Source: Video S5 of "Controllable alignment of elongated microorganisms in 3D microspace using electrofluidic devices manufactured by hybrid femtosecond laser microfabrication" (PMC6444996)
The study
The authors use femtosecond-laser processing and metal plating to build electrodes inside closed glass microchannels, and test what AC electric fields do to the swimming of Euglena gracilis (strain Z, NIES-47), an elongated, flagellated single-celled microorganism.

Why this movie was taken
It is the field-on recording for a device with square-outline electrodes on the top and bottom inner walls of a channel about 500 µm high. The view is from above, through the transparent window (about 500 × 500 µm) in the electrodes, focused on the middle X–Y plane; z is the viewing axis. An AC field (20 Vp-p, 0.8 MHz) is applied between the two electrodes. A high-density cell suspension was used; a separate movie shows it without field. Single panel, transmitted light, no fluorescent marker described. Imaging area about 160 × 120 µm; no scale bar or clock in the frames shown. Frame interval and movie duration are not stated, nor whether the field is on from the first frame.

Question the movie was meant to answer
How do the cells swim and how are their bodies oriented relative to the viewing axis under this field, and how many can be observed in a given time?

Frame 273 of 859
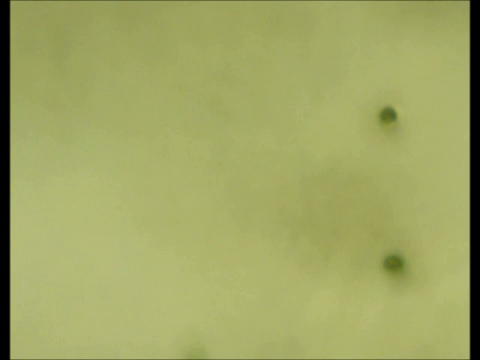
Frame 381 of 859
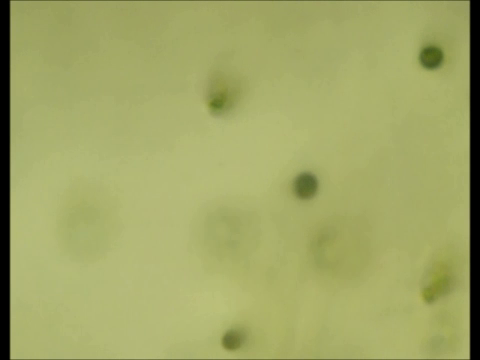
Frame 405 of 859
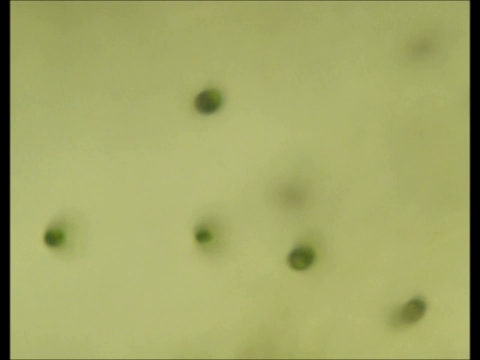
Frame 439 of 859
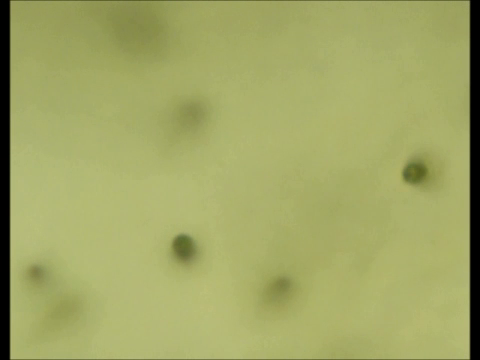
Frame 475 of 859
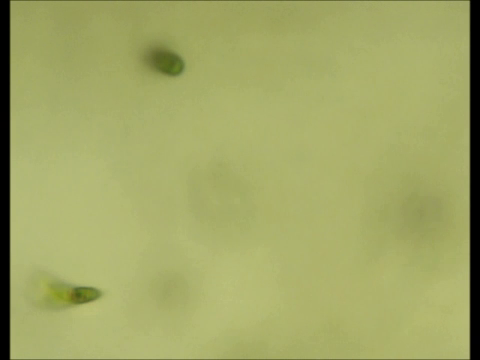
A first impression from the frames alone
The most tilted bodies belong mainly to cells swimming against the majority. In the frames, the longest sharp or nearly sharp profiles (about 17-25 µm at 319, 475, 571 and 639) belong to cells read as reversed-order. Most majority cells show 8-13 µm sections, with occasional 15-17 µm exceptions (393, 703, 853). An aligning AC torque is symmetric about its axis and should not treat the two headings differently. My guess is that a directional cue such as light or gravity adds a turning response that destabilises the unfavoured heading, so these cells are repeatedly pushed off the field axis while the torque restores them. The minority sample is small, about eight cells. An optical cause is possible, because the two sides of focus render tilt differently.

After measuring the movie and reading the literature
Euglena swimming against the majority wobble more
In a vertical alternating electric field, 40 of 47 measured Euglena crossed the image one way; the 7 going the other way wobbled more and were over-represented among the slanted cells (4 of 8), but slanted cells did not mainly belong to them and the cause was not tested.

Most Euglena in this device are held roughly end-on to the viewer, so a well-aligned cell looks like a disc and a tilted one like a short rod. Defocus reveals heading: 40 of 47 scorable crossings go from green speck through sharp disc to grey smudge, and 7 go the other way.

The finding as worded is too strong. The most tilted cells do not belong mainly to the minority: it supplies 3 of the 7 and 5 of the 10 longest sections, and 4 of 8 cells with aspect ratio above 1.4. Three minority cells are not rods, and majority track 26 is among the most tilted. The best-focus-frame test gives p=0.31, the sharpest frames give p=0.17 and 0.47, and no tilt measure survives correction over all 13 metrics (best 0.078).

What remains is enrichment. Four of 7 minority cells are rod-like against 4 of 40 others (p=0.011, post hoc), and median section length is 11.2 against 9.2 µm (p=0.010), still p=0.006 after adjusting for width, time and transit. The firmer difference, which the first reader did not measure, is sideways wobble: 1.55 against 1.18 µm, family-wise p=0.018, and p=0.0003 after adjusting for track duration and section length. Heading labels were not blind, but a simple colour rule recovers all seven plus one and gives the same picture.

Optics could inflate the tilt part. In both headings sections look longer on the grey side of focus, and the heading contrast is clear only there.

Controls are limited. No other movie has a vertical field. In Video S2, with a horizontal field, 59 right- and 70 left-heading tracks are equally aligned. In Video S4, without field, three steep crossings share the majority order, too few to show that the bias precedes the field.

A plausible cause is that cells pointing the unfavoured way keep steering by light or gravity while the torque holds them. Euglena orient tightly away from strong light and loosely toward weak light (PMC11588070), their gravitaxis can have either sign (PMC8309284), and the window field is comparatively weak. This is inference: no cue was varied, and which heading faces the lamp or points up is unknown. Chance remains a serious rival (about 30%).

The source paper neither reports nor plots tilt or wobble by heading; it attributes heading to initial body angle. My searches found no published equivalent. Deciding needs many more minority crossings, with light reversed and the chip inverted.

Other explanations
1. Chance and cell-to-cell scatter, about 30%. For: n=7; family-wise tilt p=0.078; 4 of 8 rods are majority; minority 11a, 21 and 33 round. Against: leave-one-out p 0.002-0.036 for median length and 0.002-0.008 for wobble; wobble family-wise 0.018.

2. Optical asymmetry, about 15% as main cause. For: grey-side sections are longer in both headings (majority 1.4 µm, p=3e-6; six of seven minority same sign); heading contrast grey p=0.024, green p=0.20; lost in sharpest frames. Against: complete crossings pass both sides; the grey-side comparison still differs; rods near 317, 475 and 573 are plainly slanted bodies. Front/rear body shape meets the two sides differently in the two headings and could add to this; not separable here.

3. Cells still being turned by the field or newly arrived, about 5%. For: Fig. 7 reorientation takes seconds. Against: no reason to share one heading without a cue.

4. Field non-uniformity, small. For: weaker field at window centre; majority y rho 0.31, p=0.055. Against: an AC field is blind to heading; x rho -0.11.

5. Body width: minority equal to majority (p=0.85) and adjustment leaves p=0.015; rejected.

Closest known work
Nearest opened: PMC11588070. Same: Euglena hold a tight orientation away from strong light and a broad one toward weak light, with light-triggered turning beats. Differs: no electric field; headings compared under different light levels. Left as new: two headings compared in one population held on an axis by an AC field, seen as a wobble difference in 7 vs 40 cells.

PMC8309284 (opened). Same: gravitaxis of either sign, changing over time. Differs: no field, no tilt by heading.

PMC6444996 (source, opened). Same movie; no heading-resolved tilt.

Not opened, abstracts only: PMC10967724 (gravitaxis sign depends on culture age; no field) and PMC6941824 (simulated taxis with external aligning fields, magnetic bacteria).

Searches at checks returned nothing on heading-dependent tilt in an axial AC field.

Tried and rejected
Frame artefacts: none seen. Best single frame: no effect (p=0.31). Width, start time, transit time and track duration as confounders: do not remove the difference. Wobble as a by-product of longer tracks: rises with duration in the majority (rho 0.67) but the minority excess remains after adjustment. "Mainly minority" wording: rejected by the ranks (3 of top 7, 5 of top 10). Tracks 1, 11 and 51 joined two cells and were split; track 36 stayed on one side of focus and was dropped, as were mostly edge-touching tracks. Tilt in degrees not attempted: depth of field unknown.

